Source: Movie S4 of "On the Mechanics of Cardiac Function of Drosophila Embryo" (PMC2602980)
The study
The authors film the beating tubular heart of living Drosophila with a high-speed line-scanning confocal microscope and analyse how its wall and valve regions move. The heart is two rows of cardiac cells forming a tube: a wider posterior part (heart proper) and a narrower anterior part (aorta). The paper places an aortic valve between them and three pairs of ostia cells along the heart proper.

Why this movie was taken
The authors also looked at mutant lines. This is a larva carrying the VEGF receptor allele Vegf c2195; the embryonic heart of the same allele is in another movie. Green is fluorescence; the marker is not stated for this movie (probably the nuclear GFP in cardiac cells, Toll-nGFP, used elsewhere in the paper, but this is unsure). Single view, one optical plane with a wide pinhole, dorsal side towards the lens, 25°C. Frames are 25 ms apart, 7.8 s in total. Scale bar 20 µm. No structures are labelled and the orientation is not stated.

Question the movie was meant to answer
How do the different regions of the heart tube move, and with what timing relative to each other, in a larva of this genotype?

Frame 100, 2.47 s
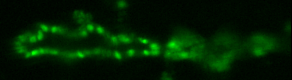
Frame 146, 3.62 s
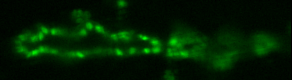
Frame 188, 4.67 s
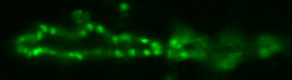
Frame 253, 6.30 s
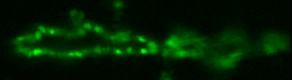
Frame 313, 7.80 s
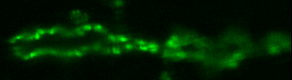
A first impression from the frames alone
Lag between regions shrinks beat by beat after the dropped beat, crosses zero, then stays small, like two coupled pacemakers re-locking. Seen (timings from the notes): the segment leads by about 0.12, 0.08 and 0.06 s and then by 0.05 s or less. The chamber is slightly ahead at 4.9 s, and a small segment lead then returns. A fixed pacing site with constant conduction speed would give a constant lag. Inference: the segment and the chamber may each be able to pace, and the dropped beat may have put them out of phase, after which they pulled together. A moving pacing site, recovering conduction, or slow tissue drift changing which cells are in the plane are rivals. Several lags are only one to three frames, so the late values are weak.

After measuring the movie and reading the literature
Fly heart lag varies beat by beat, no re-locking
In one mutant fly larva the narrow part of the heart contracted clearly before the wide chamber in 6 of 8 shared beats, by an amount that changed from beat to beat and did not settle smoothly as it would if two pacemakers were pulling back into step.

Three limits come first. There is one larva, with eight usable lags and no normal larva. Only wall motion is seen, so where a beat is started electrically is inferred. And lag follows the brightness of the out-of-focus aorta (rho 0.86, 0.74 after allowing for beat number), so a focus contribution is not excluded.

In a normal embryo the chamber squeezes first and the junction closes 59-77 ms later in 5 of 5 beats; in the same-allele embryo it closes 136-163 ms later in 4 of 4. In this larva the narrow segment closes clearly before the chamber in 6 of 8 shared beats. At beat 1 the segment closes alone while most of the imaged chamber bulges slightly; a slow narrowing of about 1 px in one part is near noise.

The reader's early timings hold. The chamber follows by 112, 64, 66, 48 and 7 ms in beats 2-6, and three thresholds and a peak-speed method agree. The rest does not. Beat 6 is simultaneous within error (95% range -14 to 10 ms), and beats 7 and 8 return to 51 and 62 ms. Re-locking oscillators should settle; this lag rebounds without a new dropped beat. The chamber also made no full contraction for the first 1.37 s, although later intervals never exceeded 1.0 s, so an independent chamber rhythm has little support. The near-constant lags in S1 and S3 (SD 8-10 ms) show that the method returns a steady lag when there is one.

Most of the lag is a step at the segment-chamber junction in 7 of 8 beats, while the imaged chamber stretch starts nearly together. The better reading is therefore variable delay at that junction, with one failed crossing. Against it, delay relates only weakly to recovery time (r -0.71, p 0.08) and beat 2 disobeys; and within the segment the near part moves first in 6 of 8 beats, so a wave arriving from farther forward is not shown.

A side lead: the far end of the segment is pushed open after the three longest intervals (3 of 3) and stays shut after 4 of 5 shorter ones. This was noticed afterwards, weakens in later windows, and does not track lag.

The paper states the reversed order and says it persists in the larva, but its figures show no larval timing. Later work places Pvr in larval valve-cell formation at this boundary, which makes a junctional fault plausible without showing one.

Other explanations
1. Two coupled pacemakers re-locking: about 8%. For: early lags fall; beat 6 is simultaneous. Against: rebound to 51-62 ms without another dropped beat, no shown zero crossing, no full chamber contraction for 1.37 s. A chamber pacemaker held down by subthreshold input cannot be excluded.
2. Start site shifting between beats, or fusion beats: about 22%, overlapping the best reading. For: the far end of the segment (x152-156) is pushed open in beats 4, 6, 9 and weakly 7, but narrows or stays flat in 2, 3, 5, 8; the three largest openings follow the three longest intervals (exact p 0.018 in early windows, 0.05 and 0.125 in later ones, chosen after looking). Against: far-end opening does not track lag (rho -0.36 to 0); within-segment slope against lag is rho 0.62, p 0.10.
3. Drift or focus as the main cause of the lag changes: about 20%. For: the aorta-brightness correlation above, and a body shift near frames 185-210. Against: segment-wall brightness rho 0.29 and 0.45, reference-blob position 0.07 and 0.24, column scatter far below the range of lags. It does not explain beat 1.
4. Passive motion of the segment by chamber pressure or pull: cannot explain beats 1 and 2; may distort beats 4, 6, 7 and 9.

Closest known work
PMC2602980 (source, opened) is nearest: same movie and the general reversal of order. Left as new: the lag varies from beat to beat, mostly as a step at the junction, with one beat that failed to reach the chamber.
PMC13156796 (opened, passages): Pvr and Pvf2 are needed for larval valve cells at the aorta-ventricle border; same receptor family and boundary, no contraction timing in the passages read.
PMC11925464 (opened, passages): larval valve-cell malformation; rab11 knockdown raises the arrhythmia index; periodic retrograde flow in dissected larvae. Same boundary and rhythm defects, no segment-to-chamber lag in the passages read.
PMC2944847 and PMC6121077 (search abstracts only): mosquito hearts alternate contraction direction; other species, adults.
Ten searches found no report of beat-by-beat lag between larval Drosophila aorta and heart.

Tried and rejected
Exponential re-locking: poor fit, rebound at beats 7-8. Interval-dependent lag: long against short intervals differ by 34 ms, exact p 0.16; 0.23 without beat 2. Far-end opening as a proxy for lag: no relation. Single-nucleus tracking: several trackers jumped between nuclei, not used for onsets. Duplicate frames: none. Within-segment slope as the cause of lag: too weak, mixed sign. Focus proxies: one of five correlates with lag and survives control for beat number, so focus is kept as a rival. Movie S2 not measurable.

